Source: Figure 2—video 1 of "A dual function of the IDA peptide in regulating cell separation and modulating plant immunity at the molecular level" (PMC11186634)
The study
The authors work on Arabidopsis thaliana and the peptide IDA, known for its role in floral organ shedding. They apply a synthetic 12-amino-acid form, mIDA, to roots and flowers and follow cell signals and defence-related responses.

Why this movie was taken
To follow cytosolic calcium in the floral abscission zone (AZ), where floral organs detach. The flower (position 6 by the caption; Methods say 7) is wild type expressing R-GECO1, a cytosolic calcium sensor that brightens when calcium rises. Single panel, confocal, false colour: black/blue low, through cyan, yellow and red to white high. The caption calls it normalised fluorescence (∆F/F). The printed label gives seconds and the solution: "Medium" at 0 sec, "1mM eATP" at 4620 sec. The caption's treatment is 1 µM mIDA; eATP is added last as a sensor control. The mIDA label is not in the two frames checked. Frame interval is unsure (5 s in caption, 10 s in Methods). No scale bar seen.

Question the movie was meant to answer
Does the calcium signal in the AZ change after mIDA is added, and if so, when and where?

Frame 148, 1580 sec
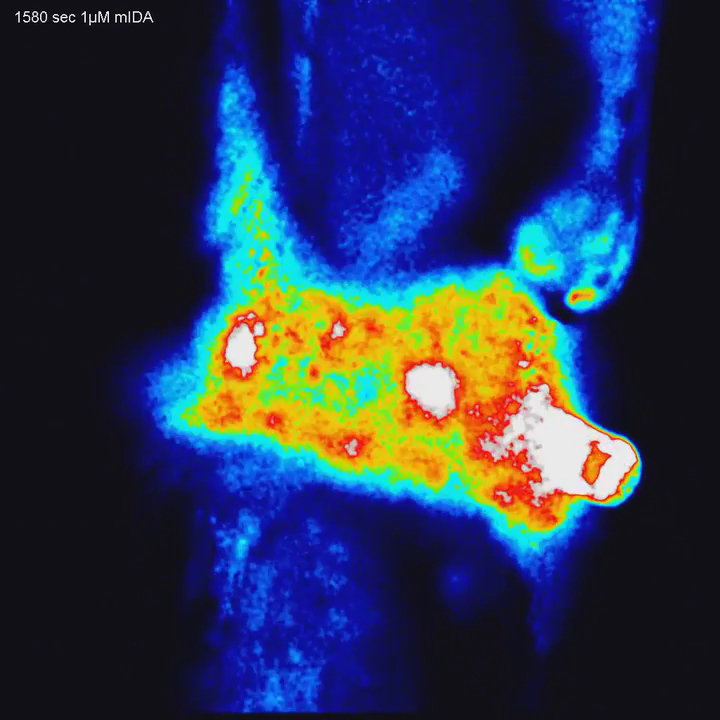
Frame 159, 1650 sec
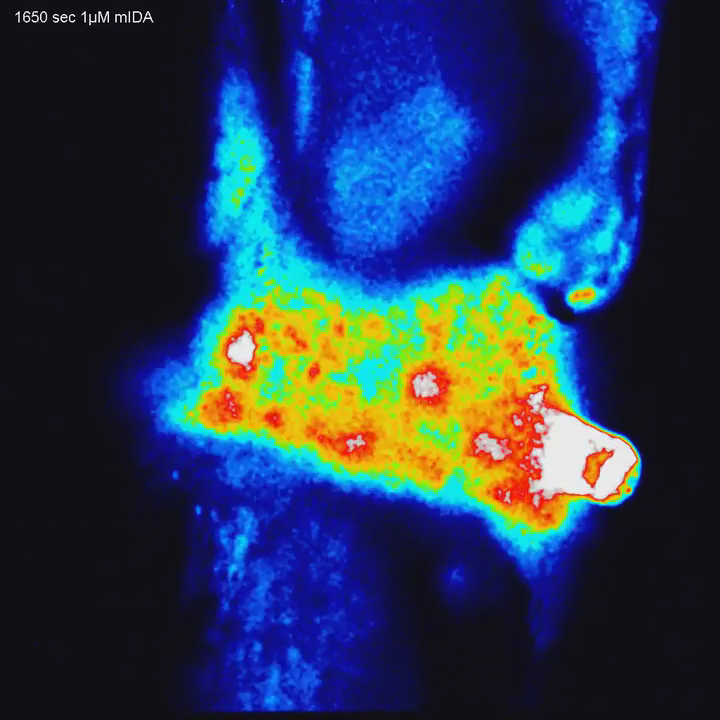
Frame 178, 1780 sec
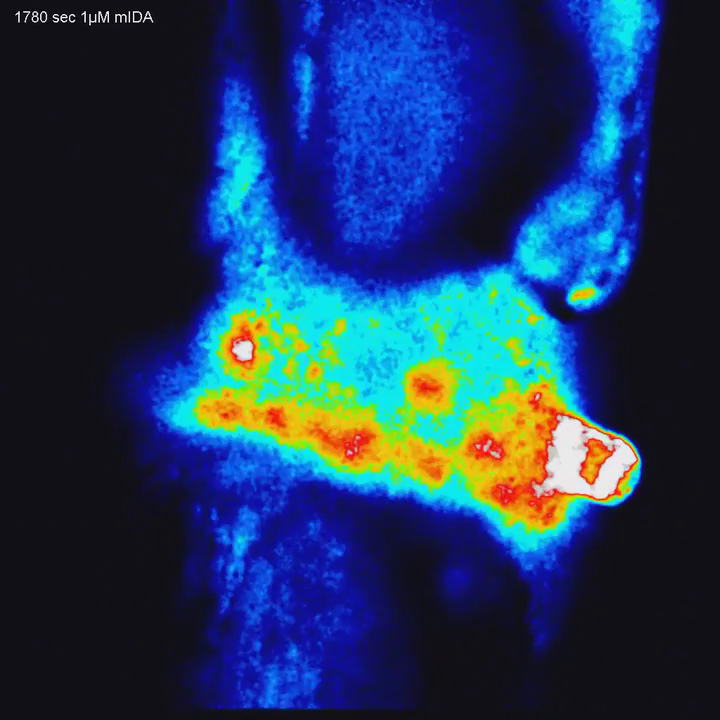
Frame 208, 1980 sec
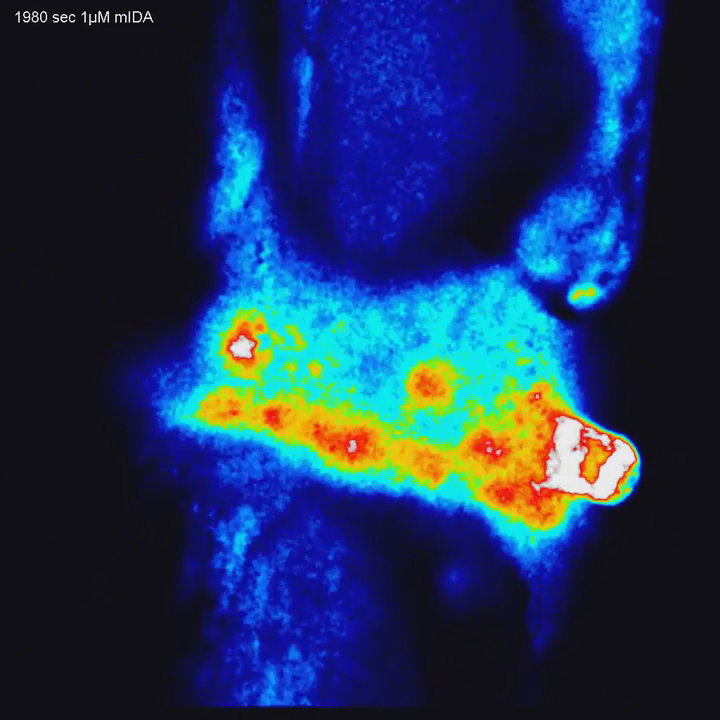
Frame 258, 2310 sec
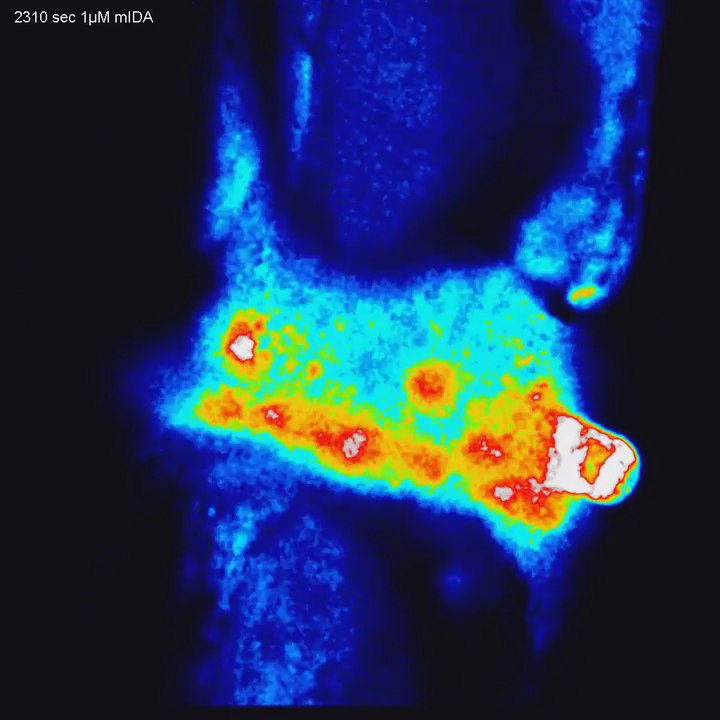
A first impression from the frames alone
The two ligands recruit opposite ends of the receptacle, and the weaker mIDA wave travels farther into the attached organs. Seen: the mIDA wave fills the upper and middle receptacle, lights the filament stalk along its length (1560-1640 s), runs up the slender organ (base about 1600 s, upper part about 1860 s) and gives a clear pistil wave, while the lower edge barely joins. The eATP wave saturates far more receptacle, including the whole lower edge, and a patch of upper pedicel lights early. Yet the upper stalk and upper slender organ hardly change and the pistil rise is fainter and slower. If distal spread were only spillover from receptacle calcium, the larger eATP wave should travel farther. Inference: IDA-responsive cells may couple preferentially to the floral organ side and eATP-responsive cells to the pedicel side, or relay through the organs may be refractory after mIDA. Bleaching, saturation and fixed treatment order are confounds.

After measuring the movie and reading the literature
Peptide calcium wave enters flower organs; ATP's hardly does
In one Arabidopsis flower, the calcium wave set off by the shedding peptide ran into the pistil and slender organs, while the stronger ATP wave given afterwards filled the lower flower base and upper stem but barely entered those organs; whether the ligand or the fixed order is the cause is untested.

The cause is untested: eATP always follows peptide treatment, and no movie here gives eATP first or alone. The contrast itself is real in the one flower filmed with mIDA. I decoded the false colour and compared each region with itself under the two stimuli. Under mIDA the pistil, slender organ and stalk show clear transients; under eATP they rise 4-22 % as much, although the upper receptacle beneath rises nearly as strongly both times. In small tiles mIDA exceeds eATP in 188 of 193 distal tiles, and in 0 of 46 along the lower edge and upper-pedicel patch. A quiet-window test resolves no mIDA response on the edge or pedicel. It also shows that eATP is not wholly absent distally: the pistil rise is small but above noise, with a front several times slower than under mIDA. Lower pedicel is only weakly eATP-favouring.

The flower slides during eATP and its plane changes at frames 342-343. Distal regions were already nearly flat before that, and moving the boxes does not recover a response. Bleaching fails as an explanation because the upper pistil and slender organ kept their baselines.

Distal reach therefore does not follow receptacle calcium. Beyond that I can only weigh causes. On the pedicel side, cells with no resolved mIDA response answered eATP strongly, which order cannot explain. On the organ side, order is the stronger candidate: in the control flower, given inactive peptide, eATP doubled a tapering structure to the frame top, and in roots an eATP relay fails after an earlier response. Against that, the receptacle itself was not refractory, and a dark organ in the control flower that may be its pistil stayed silent. The anatomy of that view is unclear to me.

The source paper plots the contrast without discussing it. My vertical profile has the shape of the Figure 2a heat map, where the mIDA band runs to the pistil end and the eATP band to the pedicel end. Of seven flowers in the supplement, two have a box above the receptacle. In the main flower that box includes receptacle rim and rises about equally to both; in the second it probably rises more to mIDA, but no later than the receptacle, which does not fit simple relay from receptacle to organ. The text reports mIDA spread into the receptacle and eATP in the proximal pedicel. In roots the contrast is absent.

What remains is a well-measured single-flower contrast with one partial echo. Label and Figure 2a disagree on when mIDA was added (after 590 s versus 5 min), so latencies should not be trusted.

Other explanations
Motion or change of plane during eATP (about 15 %): for, 6-10 px slide and a step at frames 342-343; against, distal regions were already flat in frames 317-339, the stalk and slender organ stay recognisable, and shifting the boxes does not restore a rise (at most 0.024). By frame offset from receptacle onset, mIDA had already lit stalk and low pistil in that interval, but not yet the upper slender organ, so that region is only partly protected from this rival.
Drug access or ATP breakdown around distal organs (about 6 %): no evidence for or against; untested.
Bleaching (under 3 %): stalk and low pistil baselines fall 20-25 %, but slender organ and upper pistil do not, and they show almost no eATP rise.
Record too short (about 3 %): eATP is followed about 75 frames, mIDA needed about 60 to peak farthest out; the slow eATP front means a very late distal peak could be cut off.
Glare: rejected for the mIDA pistil wave (delayed front). Under eATP the upper-pedicel patch is a separate maximum (0.49 at y 456 vs 0.36 at y 444, frame 330), not a smooth halo, but part of its rise may be glare.

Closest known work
Nearest: PMC11186634 (opened, source): same flower plotted in Figure 2a; explains mIDA versus flg22 spatial differences in roots by receptor location. Left as new: the region-by-region measurement that distal and proximal gains reverse between mIDA and eATP in one flower.
PMC6943698 (opened, passages): in Arabidopsis roots, eATP relay depends on site and order and fails after an earlier direct response, suggested to be refractory. Same: asymmetric, order-dependent relay. Differs: root, one ligand, interval of minutes.
PMC10286661 and PMC9586480 (not opened, search abstracts only): eATP waves in root tips; calcium waves driven by spreading amino acids.
Searches gave no other paper with floral mIDA-eATP comparison; open-access titles and abstracts only.

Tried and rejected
Rejected: bleaching, glare as source of the pistil wave, simple drift of the boxes, and scaling with receptacle calcium. Narrowed: 'opposite ends of the receptacle' is too strong, because upper receptacle and stalk base respond nearly equally to both; 'lower edge barely joins' becomes 'no mIDA response resolved there'. My earlier 'ten times more' for the edge is withdrawn, since the mIDA value is within noise and the eATP value clips. Failed steps: a first motion script, and tracking of the bright sliver before the plane shift. No P2K1 floral map was found.

